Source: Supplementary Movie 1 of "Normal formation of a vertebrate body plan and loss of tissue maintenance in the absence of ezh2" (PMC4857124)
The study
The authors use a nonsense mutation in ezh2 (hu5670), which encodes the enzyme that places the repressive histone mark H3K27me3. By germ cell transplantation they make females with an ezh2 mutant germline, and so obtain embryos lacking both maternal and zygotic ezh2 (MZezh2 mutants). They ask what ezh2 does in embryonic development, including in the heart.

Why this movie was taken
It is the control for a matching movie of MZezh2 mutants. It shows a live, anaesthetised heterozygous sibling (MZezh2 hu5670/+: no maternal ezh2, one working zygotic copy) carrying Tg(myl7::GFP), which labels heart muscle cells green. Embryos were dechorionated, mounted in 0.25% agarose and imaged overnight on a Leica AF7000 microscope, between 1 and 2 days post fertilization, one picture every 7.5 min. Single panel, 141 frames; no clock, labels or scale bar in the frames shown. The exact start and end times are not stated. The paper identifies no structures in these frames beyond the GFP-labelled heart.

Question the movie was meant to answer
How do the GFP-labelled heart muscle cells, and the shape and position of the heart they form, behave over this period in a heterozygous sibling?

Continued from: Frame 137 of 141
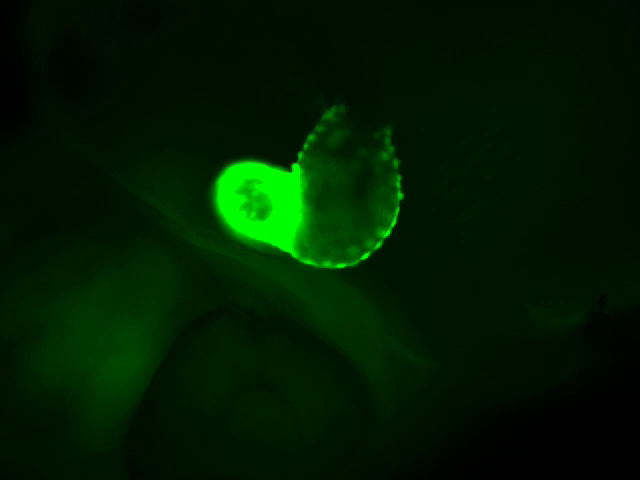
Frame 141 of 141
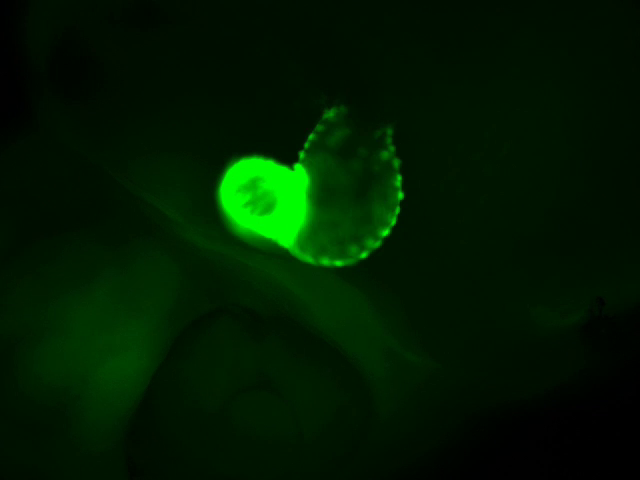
The heart ends the movie still pumping, with the ventricle close to fully squeezed beside a full atrium of sharp, separate cells. In two of the beats sampled, the ventricle was farther open and shifted toward the atrium, and its knob was thicker than now, while the atrium was full and nearly still; these are probably moments of ejection. Knob thickness rises with both opening and displacement, so these views cannot tell which one drives it.

In another beat the atrium was caught moving between full and contracted while the ventricle was still small and ragged. Its inner-curve cells below the inflow streak from the full outline to a continuous inner band, and the knob is stretched into a strip, probably early atrial contraction. The inner-curve tip stays fixed while the other blurs inward, again supporting weaker tethering there.

Across the movie, the myocardium sustains alternating contraction in two bent chambers while it slowly changes: the inflow end has moved about two-fifths of a squeezed ventricle's length from the eye, and in its filled phase the ventricle has ballooned around a junction that has not widened. One zygotic ezh2 copy is therefore compatible with a working, developing heart here; what ezh2 contributes needs the MZezh2 comparison.

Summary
The heart is a bent, two-chambered myocardial pump. A weakly GFP-positive atrium contracts and fills the strongly GFP-positive ventricle, which then ejects while the atrium refills. By elapsed movie time (17.5 h), frame 1 already shows a continuous bent tube with a wide ventricle and drawn-in atrium. The ventricle is compact one picture later and wide again at 1¾ h, so the heart is beating from the start.

All pictures sample separate beats, but sorted by form they make one closed loop. Atrial walls near the inflow draw in while the ventricle is still small (frames 90, 113), the whole atrium contracts beside a wide ventricle (96), and its junctional part is last to return to the full outline, while the ventricle is still open (111, 117). Since contraction starts at the inflow in embryonic zebrafish hearts (PMC3473062), the open ventricle beside a full atrium is probably ejecting. Atrial cardiomyocytes separate into beads when stretched and crowd together when the chamber contracts.

Two slow changes lie beneath the beat. The inflow tips move about two-fifths of a squeezed ventricle's length away from a nearly still eye, half of it in the first 5 h, and the ventricle follows by somewhat less. The ventricle also balloons, mostly in the last 5 h.

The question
The movie answers this partly. The myocardium stays continuous and keeps contracting in alternating chambers; frames 101–102 show this best. Squeezed-ventricle views (19, 102, 141) share the same bend, but the heart has moved and the atrium is slightly longer. Filled views (26, 56, 131) show the ventricle becoming rounder and about 15% wider, with a lumen section about two-fifths larger in the last 2½ h than at 2½–7½ h. The neck at the junction stays the same width, so the chambers become more distinct. This fits chamber ballooning and relative constriction at the canal. The venous pole is known to shift relative to the arterial pole during looping (PMC8354640); embryo growth or straightening could also contribute to the movement.

Heart rate cannot be measured at 7.5 min intervals, and one focal view cannot separate ballooning fully from rotation or focus. One zygotic ezh2 copy is compatible with a working heart, and such siblings are reported to develop as wild type (PMC6803366). In the companion MZezh2 movie the heart also beats, but its ventricular end is ragged and GFP-positive cells come to lie apart from it. One embryo of each cannot establish what ezh2 does.

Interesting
The strong GFP knob at the inner bend is thick and deep in the atrium when the open ventricle probably starts to eject (117), then shrinks when it is squeezed (91, 102). Junctional muscle may bunch and unfold, perhaps helping to limit backflow. The shape change is clear, its function a guess. Fast light-sheet imaging with labelled endocardium and blood could test this.

Atrial movement differs by place: near the inflow in frame 113, near the junction in frame 117. These are probably the start and end of one atrial wave, although a pull from the ventricle could add to the second. I am sure of the patterns, less of the direction, which comes from other work. Fast calcium or voltage imaging alongside wall tracking would separate active from passive movement.

Ventricular GFP is much stronger than atrial, with a sharp step. This could reflect thicker, denser myocardium or higher myl7 promoter activity. The difference is certain, but signal near saturation prevents measurement. Counting nuclei and measuring GFP per cell in unsaturated 3D stacks would distinguish them.

